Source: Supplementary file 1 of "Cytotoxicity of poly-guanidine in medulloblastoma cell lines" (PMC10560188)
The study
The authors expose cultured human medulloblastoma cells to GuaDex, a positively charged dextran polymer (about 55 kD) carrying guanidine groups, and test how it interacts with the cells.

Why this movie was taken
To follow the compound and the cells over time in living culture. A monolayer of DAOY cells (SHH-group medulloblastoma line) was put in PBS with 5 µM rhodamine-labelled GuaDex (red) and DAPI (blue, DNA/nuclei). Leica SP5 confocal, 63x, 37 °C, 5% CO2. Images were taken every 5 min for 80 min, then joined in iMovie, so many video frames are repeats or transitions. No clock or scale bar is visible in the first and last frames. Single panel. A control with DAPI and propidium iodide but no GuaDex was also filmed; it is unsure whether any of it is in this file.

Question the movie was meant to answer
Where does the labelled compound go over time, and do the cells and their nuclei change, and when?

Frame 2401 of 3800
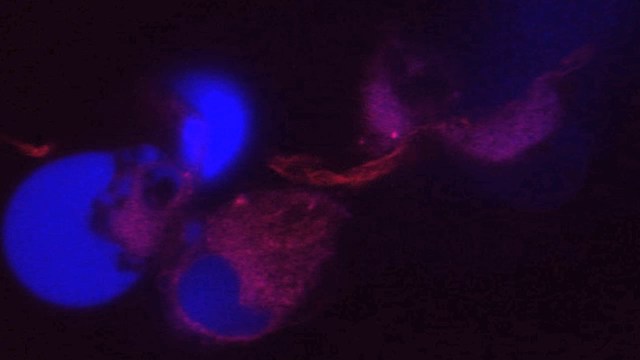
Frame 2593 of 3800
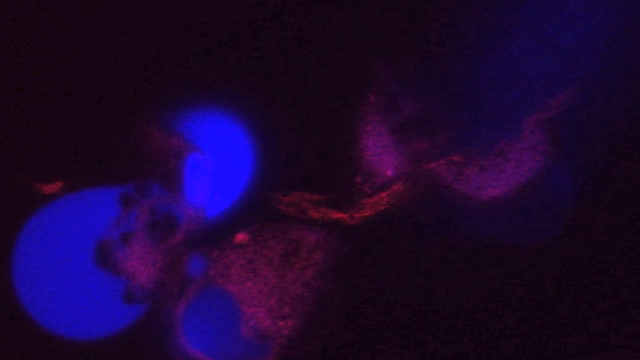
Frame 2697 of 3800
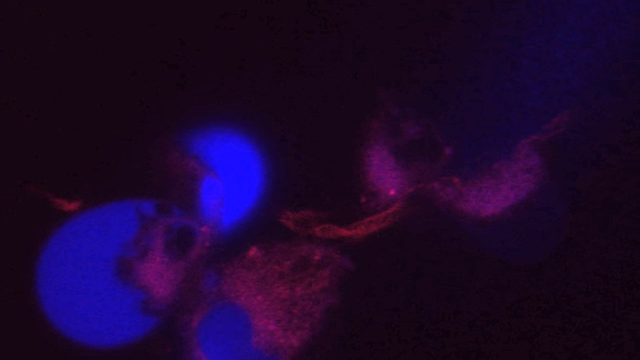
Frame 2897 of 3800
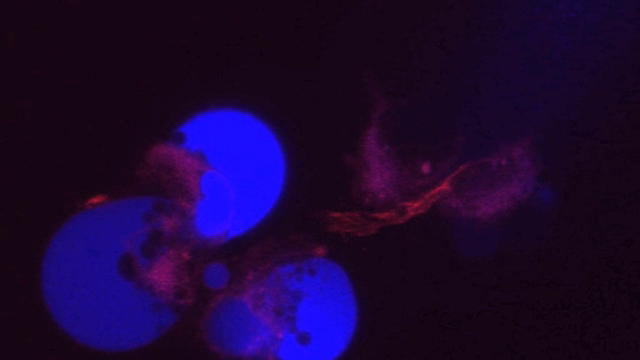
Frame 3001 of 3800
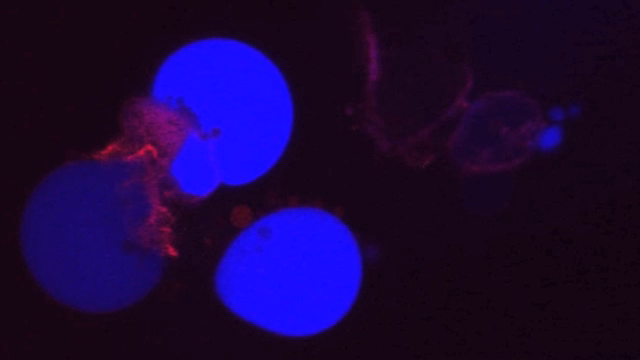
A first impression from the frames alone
The balloon is brighter in DAPI than the nucleus that should be supplying it. Seen: the kidney-shaped nucleus is dim at 2401-2697, brightens at 2709, then at 2817-2897 appears dim beside a larger, near-saturated smooth body. By 3001 that body fills the section. The older balloon stays dim in the same images, so a global gain increase does not explain it. Simple dilution of nuclear DNA into a larger volume should give a dimmer body. Inference: cytoplasmic RNA may dominate the stain, DAPI may enter in a burst when the membrane fails, or the stain may reflect a concentrated lumen rather than DNA. A section change at 2709 is a real confounder.

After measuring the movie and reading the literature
DNA dye outshines nucleus in a dying cell's balloon
In one dying tumour cell a swelling balloon reads about twice as bright with a DNA dye as the nucleus beside it, and a second outline suggests that the balloon is a blister outside the nucleus, though what the dye is binding there was not tested.

The tests that would settle this finding cannot be run: there is no z-stack, envelope or RNA marker, viability dye or untreated movie. One check also went against the simple reading. At 2899 the nucleus has a soft edge, 11-16.5 px, against mostly 5.5-8 px for the balloon, so the section grazes the nucleus and the contrast may be overstated.

The observation itself holds. In the single still that shows both (2801-2899), the balloon is 1.8-2.2 times the nucleus above background, with little clipping. The older balloon is dimmer in the same picture and falls from 192 to 68 while the background stays flat, so a gain rise is excluded. Of 3 large balloons in the late stills, all 3 exceed a rimmed body beside them: one clearly, one by at least 1.18 near the display ceiling, and one beside a body that may be a vacuole.

The reader's account needs two changes. The nucleus was not always dim: it was clipped at 2003, 232 at 2101 and 134 by 2402, before a balloon is seen. And the brightening at 2703 is gone at 2801. A blue gain drop near 2101, plane changes and repeated stills make the time course weak.

In the red channel the nucleus is a dark disc with its own rim, found on 11 of 11 rays; the balloon has a separate, much fainter rim, on 8 of 8 rays, and red cytoplasm lies between them. I infer a blister outside the nuclear envelope (about 75%). The premise that the nucleus should supply the balloon is therefore an assumption.

What the dye binds is untested. RNA and burst entry, as the reader proposed, are possible. Escaped DNA is as likely: the nucleus dims first, and a blue plume leaves another cell at 801-1201. The balloon's section total is 6-7 times that of the dimmed nucleus, but dye keeps entering, so dilution arguments do not decide. GuaDex, PBS and UV/DAPI damage cannot be separated as causes.

The paper describes membrane and nuclear blebs, faster DAPI entry and 'increasing nuclear volume'. In the passages read and all three figures it does not compare balloon with nucleus. The nearest paper opened, on bubbling death, has one large bubble per dying cell but places DAPI uptake later and in the nucleus. What remains new is the reversed contrast beside a persisting nuclear outline, in one clear cell: a new case of a known kind.

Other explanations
1) Balloon is the swollen nucleus or a nuclear bleb (the paper's 'increasing nuclear volume'): about 20%. For: DAPI-positive, smooth; by 3004 no separate nucleus is seen in this cell. Against: rimmed nucleus and balloon side by side at 2801-2899, and both still in the second cell at 3606. A bleb of the outer envelope cannot be excluded without markers.
2) Nuclear DNA leaked into the blister: about 40% as a contributor. For: nucleus falls from 232 to 134 before the balloon is seen; a blue plume leaves the upper cell at 801-1201; a balloon could already lie out of plane at 2703. Against a fixed-dye transfer: section-summed blue is 6-7 times the dimmed nucleus, but DAPI keeps entering and the earlier nucleus was clipped, so DNA is not excluded.
3) Focus/grazing section makes the nucleus look too dim: about 30% for a large share of the ratio, raised after a check (nuclear edge 11-16.5 px vs mostly 5.5-8 px). The clear red rim shows that the plane does cut the nucleus.
4) Gain/display change: under 5% for the same-picture ratio; likely near 2101, so it may contribute to nuclear dimming over time.
5) Photobleaching of this nucleus alone: about 5%.
6) DAPI/UV phototoxicity or PBS as the cause of blistering: cannot be judged without the control.

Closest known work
Nearest opened: PMC4480731 (passages only): bubbling death after UV/cold shock, one large bubble per cell, formed before nuclear uptake of PI and DAPI; bubble wall described as probably inner nuclear plus plasma membrane. Same: one large smooth bubble on a dying cell. Different: here the balloon is DAPI-bright, at 37 C, and a nuclear outline stays beside it. PMC10560188 (source, opened): same movie, blue bodies read as nuclear changes. PMC12338662 (passages): cationic histones cause blebbing and permeability in endothelial cells; FM1-43 fills cytoplasm, nucleus unstained; no DAPI balloon in the passages read. PMC6586354 (passages): pore-forming toxin, large blebs and rapid death; balloon and nucleus dye not compared in the passages read. Abstracts only: PMC12904361, chromatin streams piercing nuclear and plasma membranes; PMC3513597, oncosis. Left as new: only the inverted DAPI contrast beside a persisting nuclear outline, 1 clear cell.

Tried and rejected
Global gain rise (left balloon falls, background flat). Late stills as independent time points (repeats). Mass balance as proof against DNA (dye influx, clipping, single sections). Lasting nuclear brightening at 2703 (gone at 2801). Focus as irrelevant: rejected, nuclear edges are about twice as soft. Left cell as a third secure case: rejected, its rimmed body may be a vacuole. Exact minutes: about 39 clips do not map onto 17 time points. Ten literature searches gave no direct report of DAPI-RNA staining of blebs; abstracts-only search, so absence is weak evidence.

